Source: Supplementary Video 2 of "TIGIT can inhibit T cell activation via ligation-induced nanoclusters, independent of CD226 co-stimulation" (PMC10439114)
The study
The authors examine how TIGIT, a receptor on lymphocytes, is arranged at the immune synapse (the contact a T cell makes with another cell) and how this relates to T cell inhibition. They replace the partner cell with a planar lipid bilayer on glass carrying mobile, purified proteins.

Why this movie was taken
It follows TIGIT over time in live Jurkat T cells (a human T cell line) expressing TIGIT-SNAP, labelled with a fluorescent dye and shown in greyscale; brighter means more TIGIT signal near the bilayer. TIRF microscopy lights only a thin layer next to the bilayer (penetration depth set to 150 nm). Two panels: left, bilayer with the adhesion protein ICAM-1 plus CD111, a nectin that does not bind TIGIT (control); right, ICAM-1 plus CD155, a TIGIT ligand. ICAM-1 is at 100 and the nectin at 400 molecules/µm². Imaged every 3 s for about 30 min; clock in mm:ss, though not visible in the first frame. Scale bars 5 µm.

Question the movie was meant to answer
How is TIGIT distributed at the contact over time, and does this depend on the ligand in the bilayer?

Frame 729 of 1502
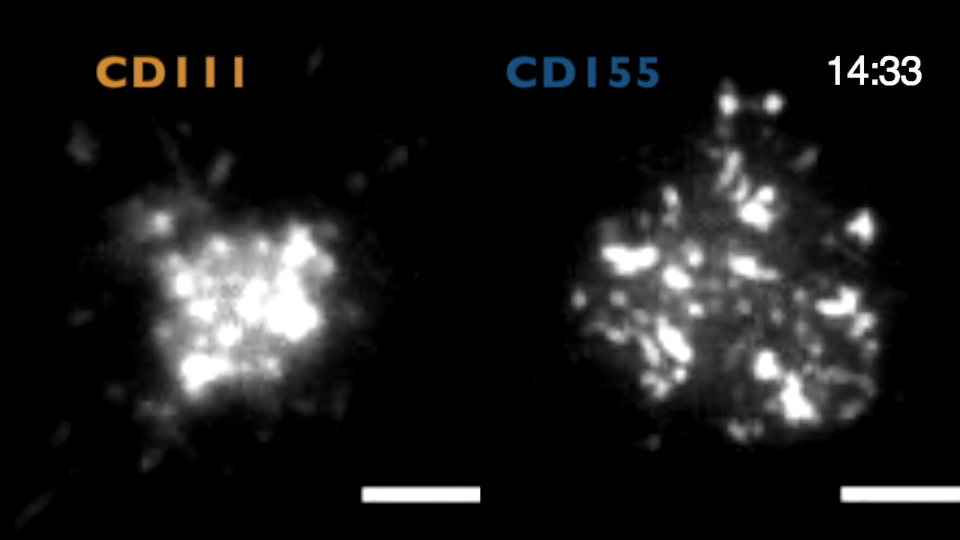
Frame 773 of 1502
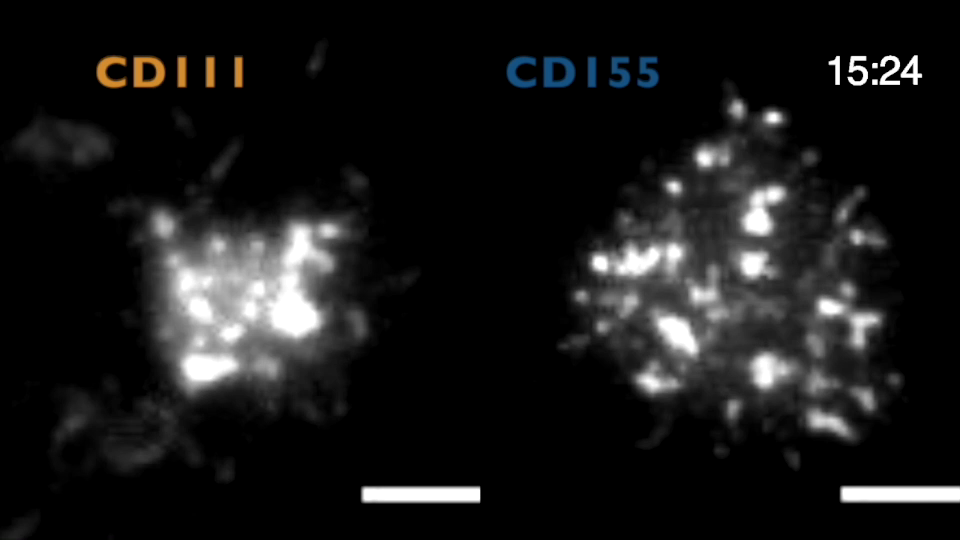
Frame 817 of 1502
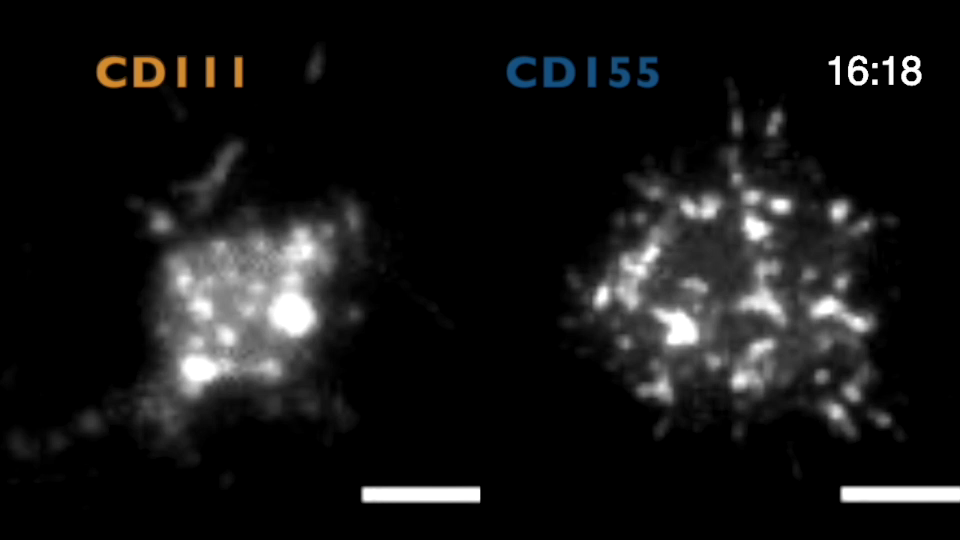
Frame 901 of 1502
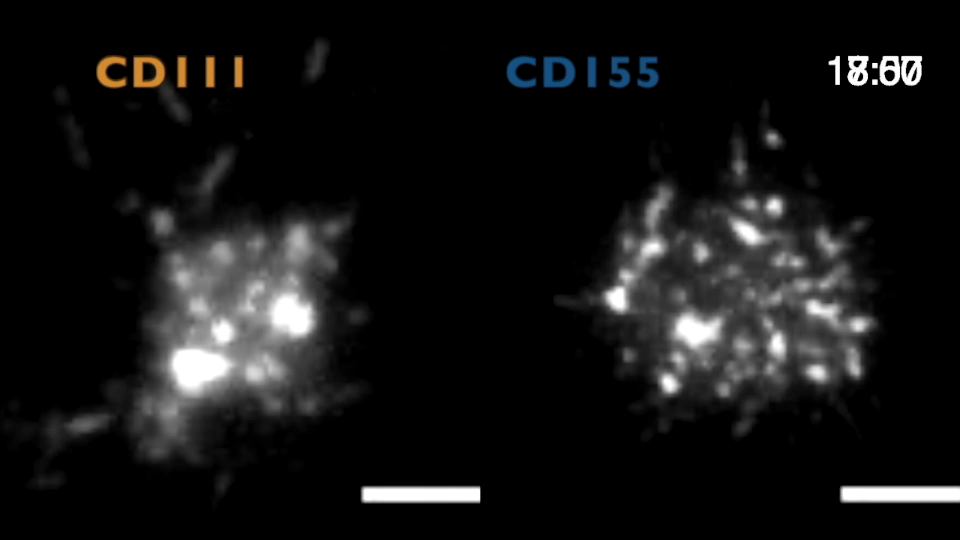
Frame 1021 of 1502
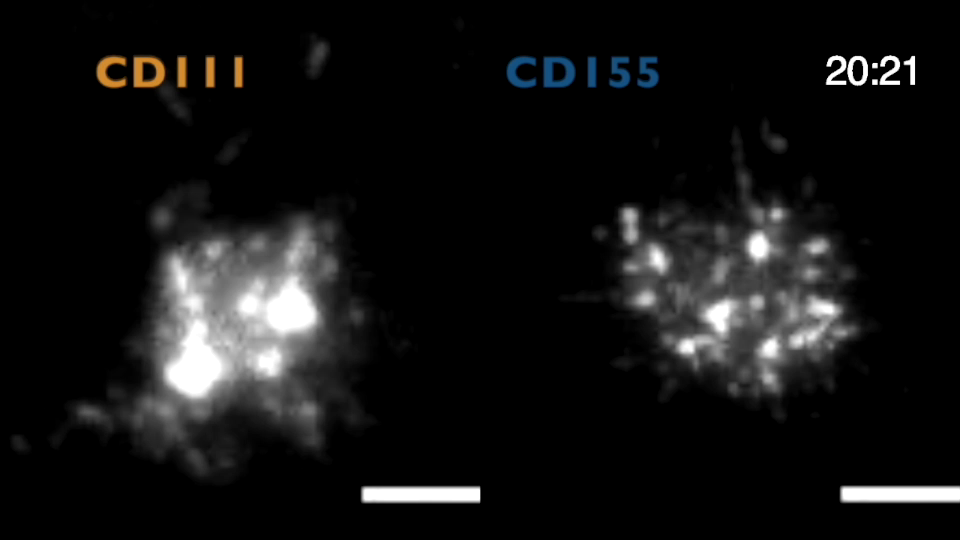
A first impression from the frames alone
A TIGIT-positive spot is left behind and hardly moves for over ten minutes as the cell retracts. Seen: two dots sit at the tip of the contact at 14:33. As that border retracts, thin fibres remain (16:15). One spot is still visible at the end, within roughly 0.3 µm of the same place by eye from about 18:48 on, although its fibre is gone by about 22:42. The dots lie where the exported cluster had split at about 10:27, so the spot may descend from it; continuity was not tracked frame by frame. Known: T cells can shed receptor-bearing synaptic ectosomes or leave retraction fragments. Inference: the cell may deposit TIGIT on ligand-bearing surfaces, which would be a way to lose receptor. The immobility is odd, because a small fragment held only by mobile CD155 should drift. Either many bonds, an immobile bilayer spot or an unseen tether holds it.

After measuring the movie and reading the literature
A TIGIT spot stays outside the shrinking contact
In one T cell on a surface carrying TIGIT's ligand, one dot of TIGIT stayed almost in place outside the contact for over ten minutes with no visible link to the cell, but the movie cannot show whether it was shed or still hung on a thread too dim or too high to see.

What cannot be settled comes first. Shedding would need a membrane dye, unclipped data, cell wash-off and many cells on both ligands. None is available. There is one spot, in one cell, and only one live movie.

When a T cell withdraws, bits of its edge can stay on the surface, still roped to the cell or cut off. The spot is real. Its place was dark before the cell spread there. It comes from the right-hand of two bright bodies at the contact's tip and separates at about 16:45. Descent from the cluster that split at 10:27 is likely by eye, but my automatic tracks were ambiguous before frame 913.

From 18.8 min its position had an SD of about 0.11 µm per axis and never lay more than 0.39 µm from the mean. It made two small shifts, so it was confined rather than fixed.

Two corrections matter. First, its fibre points outward, away from the cell, and shortens into the spot; its loss is not a broken tether. Second, the edge withdrew here mainly before about 18.8 min. Afterwards the gap stayed nearly flat, 1.6-1.9 µm, while the contact shrank elsewhere. The long still period is therefore less surprising than it first seemed, and the spot's failure to follow the edge says little.

No bridge appeared at frames 1150-1240 and 1250-1340, where a neighbouring fibre would read 29-60 grey levels; occasional signal appeared before and after. But black is clipped. The paper's Fig. 3f at T=25, about 28:20 in the movie, prints the spot and shows a fainter outer dot and fine fibres that the movie mostly loses. A dim or arching thread remains the likelier reading to me.

CD155 dependence is not supported. On CD111, which does not bind TIGIT, isolated rods outside the contact also lasted: 1 of 16 tracked objects for over 10 min, against 2 of 9 on CD155, including one faint and intermittent. One CD111 rod was equally confined for 5 min. With one cell per panel these counts cannot be compared statistically. ICAM-1 adhesion or an attached process could hold such pieces.

The paper describes centripetal motion, fusion and splitting, and I found no mention of deposits. The nearest paper opened reports CD40-dependent CD40L puncta left by T cells; microvillus particles and gp120-driven CD4 transfer without TCR stimulation are related. What is left as new is only TIGIT, on CD155, without TCR ligand, once.

Verdict: observation confirmed with corrections; deposition of TIGIT as a route of receptor loss cannot be judged.

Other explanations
1. Detached receptor-bearing remnant (severed fibre, microvillus particle, ectosome): about 30%. For: no visible bridge for minutes; ligand present. Against: 1 object, no marker, clipped display, stationary TIGIT rods also on CD111.
2. Debris from elsewhere, free dye or ligand patch, or other: about 8%. Against: dark before the cell, traced from an edge cluster.
3. Compression or repeated-frame artefact: about 2%. Against: it jitters and dims, and is printed in Fig. 3f.
Separate question, what holds it still: TIGIT-CD155 bonds, LFA-1-ICAM-1 adhesion, a bilayer defect or an attached process; none is distinguishable here. A CD111 rod was as confined without TIGIT ligand (SD 0.10/0.09 µm, net 0.18 µm over 5 min), so CD155 bonds are not required. Other CD111 rods moved more (SD 0.25/0.10 µm) and some came and went.

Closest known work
Nearest: PMC6748831 (opened). T cells turning migratory leave CD40L puncta tethered to bilayers only when CD40 is present. Same: TIRF, mobile ligand bilayer, receptor puncta left by the cell. Differs: TCR stimulation, CD40L, markers and controls.
PMC6128830 (opened): TCR-bearing microvillus particles separate from T cells on pMHC/ICAM-1 bilayers; needs LFA-1 and said to need TCR signalling, whose ligand is absent here.
PMC9203538 (opened): CD80/86 raises CD28 transfer; gp120 promotes CD4 transfer even without TCR stimulation. Nearest precedent for ligand-driven export without TCR ligand.
PMC11679564 (opened): TIGIT loss by monocyte trogocytosis with anti-TIGIT antibody; Fc-dependent, not CD155.
PMC10205730, PMC7614748, PMC11473597: openings seen in searches only, not opened.
Left as new: only the receptor and setting, a TIGIT remnant on CD155/ICAM-1 without TCR ligand, from one spot. No such report was found in a limited search.

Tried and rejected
Tests the shedding claim needs and that cannot be run here: membrane dye with unclipped raw data (tether), cell wash-off and remnant counts, CD63/BST2 markers, local bilayer FRAP, many cells on CD155 versus CD111. Tests run: pre-existing debris rejected; coupling to the cell edge not found, but weak because the edge was nearly still; ligand specificity not supported (CD111 rods persist). Bleaching cannot be separated from loss of material. The fraction of TIGIT lost was not measured because the display is clipped. Label letters picked up by the object scan were excluded.

